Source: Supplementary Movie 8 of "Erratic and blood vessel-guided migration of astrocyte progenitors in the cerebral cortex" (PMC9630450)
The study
The authors label cells born in the ventricular zone of the developing mouse cerebral cortex by in utero electroporation, and use time-lapse imaging and lineage tracing to study how astrocyte progenitors move and where they settle.

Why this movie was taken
Earlier recordings were made in brain slices, so this one was made in the intact brain of a living embryo still connected to the anaesthetised mother. Flt1-DsRed embryos (DsRed in vascular endothelial cells, so blood vessels; shown in magenta) were electroporated at E15 with a plasmid system designed to express GFP (green) in astrocyte progenitors and exclude neurons. Two-photon imaging was done at E17 through a cranial window, with stacks in 1 µm z-steps about every 1 min. The two panels show the same 3D space: upper, xy plane; lower, xz plane. The printed clock is h:mm, from 00:00 to 04:10. No scale bar is visible in the frames. No drug or gene knockout is mentioned for this recording.

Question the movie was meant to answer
In the intact living brain, what do the GFP-labelled cells do over about four hours, and how are they positioned relative to the blood vessels?

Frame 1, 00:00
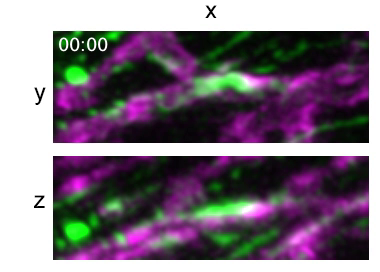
In the E17 mouse cortex, radial glia in the ventricular zone have largely stopped producing neurons and, from about E16.5, generate progenitors of astrocytes and oligodendrocytes [PMC8055813]. These must spread outward through tissue crossed by radial fibres and a growing capillary network. Vessels could serve them as a track, an adhesive surface or a source of signals, and mature astrocytes eventually wrap them with endfeet. Here DsRed marks endothelial cells and GFP marks cells of the E15-electroporated cohort, enriched for astrocyte progenitors. With the placental circulation intact, the recording can test whether these cells move in living brain, and whether they follow vessels.

At the start, a GFP-labelled stretch lies along a vessel close to a branch point, its long axis matching the vessel's. It has two lobes, a brighter one slightly angled against a dimmer one, so it could be one elongated cell, two abutting cells or a recently divided pair. GFP and DsRed adjoin or overlap in both the xy and xz planes, so it is probably apposed to the vessel wall rather than merely passing above it, although two-photon axial blur prevents proof of membrane contact. A separate compact, rounded GFP-labelled cell sits beside another vessel segment; it could be resting, preparing to divide or unhealthy. Thin GFP-labelled processes nearby are probably radial glial fibres or progenitor processes. One frame cannot show whether the stretch is migrating or anchored.

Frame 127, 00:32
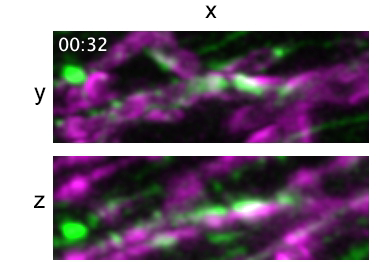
The GFP-labelled stretch on the vessel is resolving into two bodies, while neither yet travels far. The dip between its two lobes deepens from about 00:16, and by 00:32 a gap about a quarter of the round cell's width separates a bright leading body, farther from the branch, from a dimmer rear body beside it. The gap opens in both planes while the outer ends of the pair and the vessel junction almost hold their places, so the facing sides are drawing apart; this is not one cell body advancing and leaving a tail. Two overlapping neighbours could be separating, or the pair could be daughters of a division completed before recording. No mitotic rounding or chromosome separation is visible, so division is not established.

A GFP-labelled swelling ahead on the same vessel could be the leading cell's process, and the rear body continues as thin GFP along the vessel in the other direction, so each may be polarised away from its partner.

The round cell barely moves. Beside it, a DsRed-bright crescent emerges by about 00:11 and shifts away from it, perhaps an endothelial cell changing shape or a curved vessel wall entering the imaged depth. From about 00:10 a compact GFP spot brightens on a neighbouring vessel branch; its source is unknown.

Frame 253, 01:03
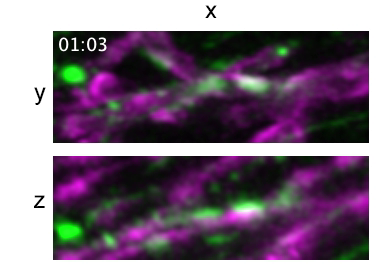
The two GFP-labelled cells on the vessel keep drawing apart, mainly along their facing sides. The gap between them grows from about a quarter to about three quarters of the round cell's width by 01:03. The leading cell has nearly paused: its rear draws in slightly and its front gains little. The dimmer cell behind also pulls its facing edge back a little, while the vessel junction stays in place, so drift does not explain the widening. In the xz plane the leading cell's GFP stays along one face of the DsRed-labelled wall, so it has remained closely associated with the vessel for an hour, which fits adhesion better than a chance crossing.

Ahead of the leading body, the faint GFP swelling changes more: it broadens, thins and broadens again, and by 01:03 it reaches obliquely toward an adjoining vessel segment. If it belongs to this cell, its leading process may be probing while the body rests, as in stop-and-go migration; another labelled process is possible.

The round cell remains compact and undivided. The DsRed crescent beside it becomes a clearer hook, perhaps a curved vessel wall or a reshaping endothelial cell.

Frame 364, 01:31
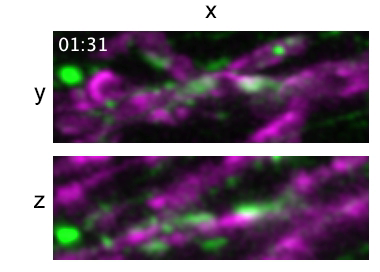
The leading GFP-labelled cell is close to its resting place but seems to be extending again. The body's rear holds its position near the branch while GFP draws out ahead of it. After a compact phase around 01:17, a tapered, nearly continuous signal joins the body to the forward swelling by 01:26 to 01:31, in both planes. This strengthens the idea that the swelling is the cell's own leading process, though a second process overlapping it remains possible.

In xz, the DsRed-bright patch of wall beneath the body now lies farther behind it, whereas neighbouring landmarks shift less along the vessel. The cell may therefore be creeping forward over the endothelium, or that endothelial patch may itself be changing. The whole field also shifts in depth from about 01:20, which makes small changes in z unreliable.

The dimmer cell behind moves its facing edge and brightest point back along the vessel, and the gap now slightly exceeds the round cell's width. It is moving opposite to the leading cell's extension, which a shared shift of the field cannot produce. The round cell remains undivided and nearly stationary. The DsRed hook beside it opens into a broader C, more like a curved vessel wall, though endothelial reshaping remains possible.

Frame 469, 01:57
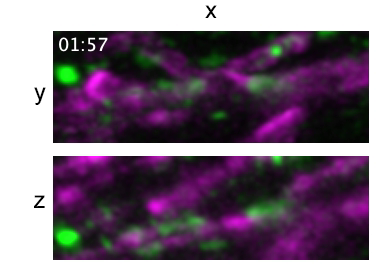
The two GFP-labelled cells are now moving apart along the vessel, each reshaping outward. The leading cell slowly brings its body forward into the stretch it had extended along the endothelium. Between 01:31 and 01:57 its rear gradually clears the DsRed-bright wall patch that lay beneath it in xz, while that patch and the round cell shift slightly the opposite way, so whole-field drift is unlikely to explain the advance. Its front also extends, and the tapered process merges into a blunter, more even profile. This is what body translocation into a leading process would look like. Actomyosin contraction at the rear could drive it, but is not visible here.

The dimmer cell behind does the mirror image: its facing edge withdraws while GFP lengthens along the vessel away from the first cell, as fragments rather than one body. It may be sending out a process in that direction. The gap reaches about twice the round cell's width.

The leading cell keeps close to the vessel in both planes. Its GFP dims by more than the field does, probably through spreading or a change in depth, since the field shifted in depth until about 01:38. The round cell remains undivided. The DsRed C beside it keeps its place and fills in rather than opening further.

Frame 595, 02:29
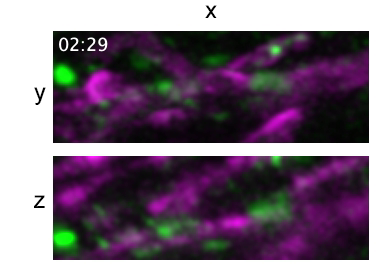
The cell behind makes the main move of this interval: its GFP mass shifts backward along the vessel into the stretch it had extended. Around 02:00 its signal is spread out, with the brightest part still switching between the two ends. By about 02:21 the side facing the leading cell has faded and GFP lies in a compact body at the far end, more than one round-cell width farther back, in both planes. The vessel junction and neighbouring spots shift far less. This looks like a cell body translocating along its own process, away from its partner, although redistribution of cytoplasm, or one labelled piece fading as another brightens, could look similar. The gap between the two cells is now about three and a half round-cell widths.

The leading cell has nearly stopped advancing and is changing shape instead. From about 02:15 it becomes blunter in xy and deeper in xz. Both ends gain only slightly. This fits a cell rounding up after its body has caught up with the leading process, a second pause in a stop-and-go cycle. It could also be extending toward the adjoining vessel segment, though axial blur makes its depth hard to judge. It stays beside the vessel throughout.

The round cell shows no division. The DsRed C beside it thickens into more of a dome, which could be a different section of a curved vessel wall.

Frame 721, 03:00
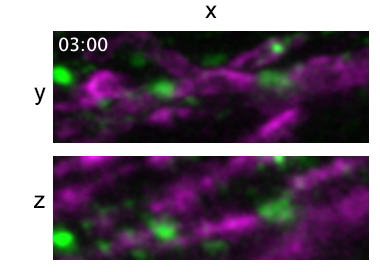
The leading GFP-labelled cell is contracting again from behind. It holds its place until about 02:50, then its rear moves forward by about a third of the round cell's width by 03:00 while the front gains less, leaving a shorter, rounder body in both planes. Nearby landmarks shift much less than the rear, so drift is unlikely to explain it. The DsRed-bright wall patch holds its place and now ends just behind the cell, so the cell is moving off that part of the endothelium while still beside the vessel. Slow creep with long pauses continues to fit stop-and-go movement.

The cell behind has completed its backward shift and now consolidates there. Its GFP brightens into one oval body beside the vessel from about 02:36 in both planes, and the last signal on the facing side fades. This makes a separate cell much more likely than a trailing process of the first. It is probably drawing its cytoplasm together after translocating, though movement into the imaged planes could contribute. Its centre no longer moves, and no division is visible. About four round-cell widths now separate the two cells. The round cell also remains undivided.

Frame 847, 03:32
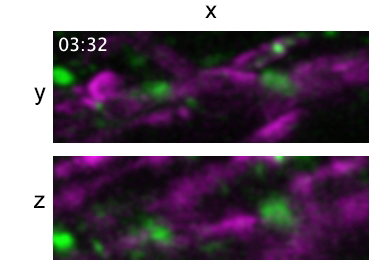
The leading GFP-labelled cell is reshaping in place rather than travelling. Its rear edge has settled by about 03:06 and its front gains almost nothing. A short point at its rear, aimed at the DsRed-bright wall behind it in xz, becomes less distinct by 03:32; the body is rounder, and a darker gap separates it from that wall patch. This could be a last thin process being withdrawn, perhaps with release of a local adhesion, but blur hides the contact and the main rear edge does not move. In xy the body lies more obliquely across the vessel, perhaps turning toward the neighbouring segment, and it still adjoins DsRed signal.

The cell behind has also stopped. Its oval body keeps much the same size and place after its earlier backward shift; its slight dimming matches dimming across the field, so it is not evidence of a change in the cell. In xz a diffuse extension appears on the side away from the first cell, perhaps a process being sent out in that direction. It does not prepare visibly for division. The two cells, having moved in opposite directions, now pause at about the same time. The round cell stays still and undivided.

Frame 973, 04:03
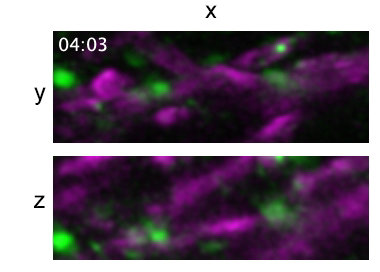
The leading GFP-labelled cell stays parked through this half hour, holding its place just ahead of the DsRed-bright wall patch in both planes. The dark gap behind it in xz closes around 03:37 to 03:42, when the whole field is briefly brighter, then opens again from about 03:46. Its local contact with that patch therefore cannot be judged from the gap alone. The body dims after this bright phase and becomes broader toward its front in xz, perhaps because the cell is spreading or shifting in depth; the round cell is too close to the top of the display range to serve as a brightness reference.

Ahead of it, a small spot of GFP overlapping DsRed becomes clearer on the next vessel segment from about 03:47 and persists in xz, with a faint counterpart in xy by 04:03. GFP of similar strength was there shortly before 03:00, so it comes and goes. If it belongs to this cell, a leading process may be sampling endothelium repeatedly; no continuous connection is visible, so another labelled process is possible.

The cell behind alternates between broader and compact forms without moving on, its diffuse outer signal now overlapping DsRed. The round cell remains still and undivided.

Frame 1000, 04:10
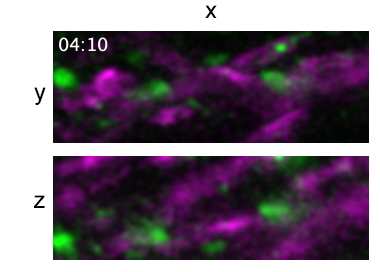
The leading GFP-labelled cell ends the recording still parked just ahead of the DsRed-bright wall patch. Its body brightens again and looks flatter in xz at 04:10, but the last frame is sharper overall, so this is weak evidence for reshaping. The GFP spot on the next vessel segment fades, leaving mainly DsRed there, which weakens my suggestion of a process settling on that endothelium; a brief probe or depth change remains possible.

The cell behind keeps its place and extends a diffuse tail away from the first cell. The round cell shows no division, though it now lies partly against the edge of the field.

Over four hours, one GFP-labelled stretch on a vessel became two bodies that moved apart in opposite directions along it, each by nearly two round-cell widths relative to the vessel junction, and both had settled by about three hours. Most of the movement came as body shifts into stretches already extended. This is consistent with vessel-associated migration in living brain, but cannot show that the vessel guides the cells, whether they are sisters, or their astrocyte fate.

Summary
Late in embryonic neurogenesis, cortical radial glia increasingly produce glial progenitors, which must disperse through tissue already threaded by capillaries. Vessels could offer them adhesion, a track or signals.

At 00:00, GFP forms one two-lobed stretch along a DsRed-labelled vessel near a branch. From about 00:16 it resolves into a bright leading body and a dimmer rear body, and over the next two and a half hours they move apart in opposite directions along the vessel. The leading cell nearly pauses around 01:03, extends by 01:31, advances into that extension by 01:57, and draws in its rear again around 02:50 to 03:00. The rear cell stretches away from it by 01:57; then, between about 02:00 and 02:21, its GFP mass shifts to the far end and gathers into a compact body. The gap grows from about a quarter of the round cell's width at 00:32 to about four widths at 03:00, then changes little. Each cell moves nearly two widths relative to the vessel junction, far more than the tissue drifts. This fits stop-and-go migration, with the body following an extended process; the forces driving it are unseen. The round cell remains compact, with no division seen.

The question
Partly answered. In living brain, two labelled cells separate along one vessel, each in short steps, and then pause (00:00, 01:03, 02:29, 03:00), while a round cell barely moves.

Early vessel association is convincing: GFP and DsRed adjoin or overlap in both planes at 00:00 and 01:03. Later it is weaker. At 03:32 and 04:10 the leading cell lies beside DsRed signal in xy but apart from the brightest wall in xz, so continuous contact is unproven; a shift of the whole field in depth around 01:20 to 01:38 and fading signal add uncertainty. With few cells, no perturbation and no fate marker, the movie cannot show vessel guidance or astrocyte identity.

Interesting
1. One GFP stretch becomes two bodies that end far apart along the vessel (00:00, 01:03, 03:32). They could be daughters of a division completed before recording, now dispersing, or two neighbours that initially overlapped. Confidence in the separation is high; in division, low, because no mitotic rounding is seen. Nuclear H2B reporters with sparse multicolour labelling, begun earlier, would distinguish these.

2. The leading cell overlaps DsRed while elongated, but becomes rounder and deeper beyond the bright wall (01:03 versus 03:32). Weaker adhesion might accompany pausing. Confidence is low because of axial blur and changing signal. Membrane reporters, higher-resolution imaging and integrin perturbation could test this.

3. A compact GFP spot brightens on a neighbouring vessel branch from about 00:10 and stays there to the end, hardly moving while both cells reshape. In xz it lies near the edge of the imaged depth, more than two round-cell widths from the leading body, so it is unlikely to be simply that cell's front. It might be a stable contact of another process, possibly an endfoot precursor, or a cell fragment. Confidence in its persistence is high; in its identity, low. Membrane-GFP tracing and correlative electron microscopy could identify its source.

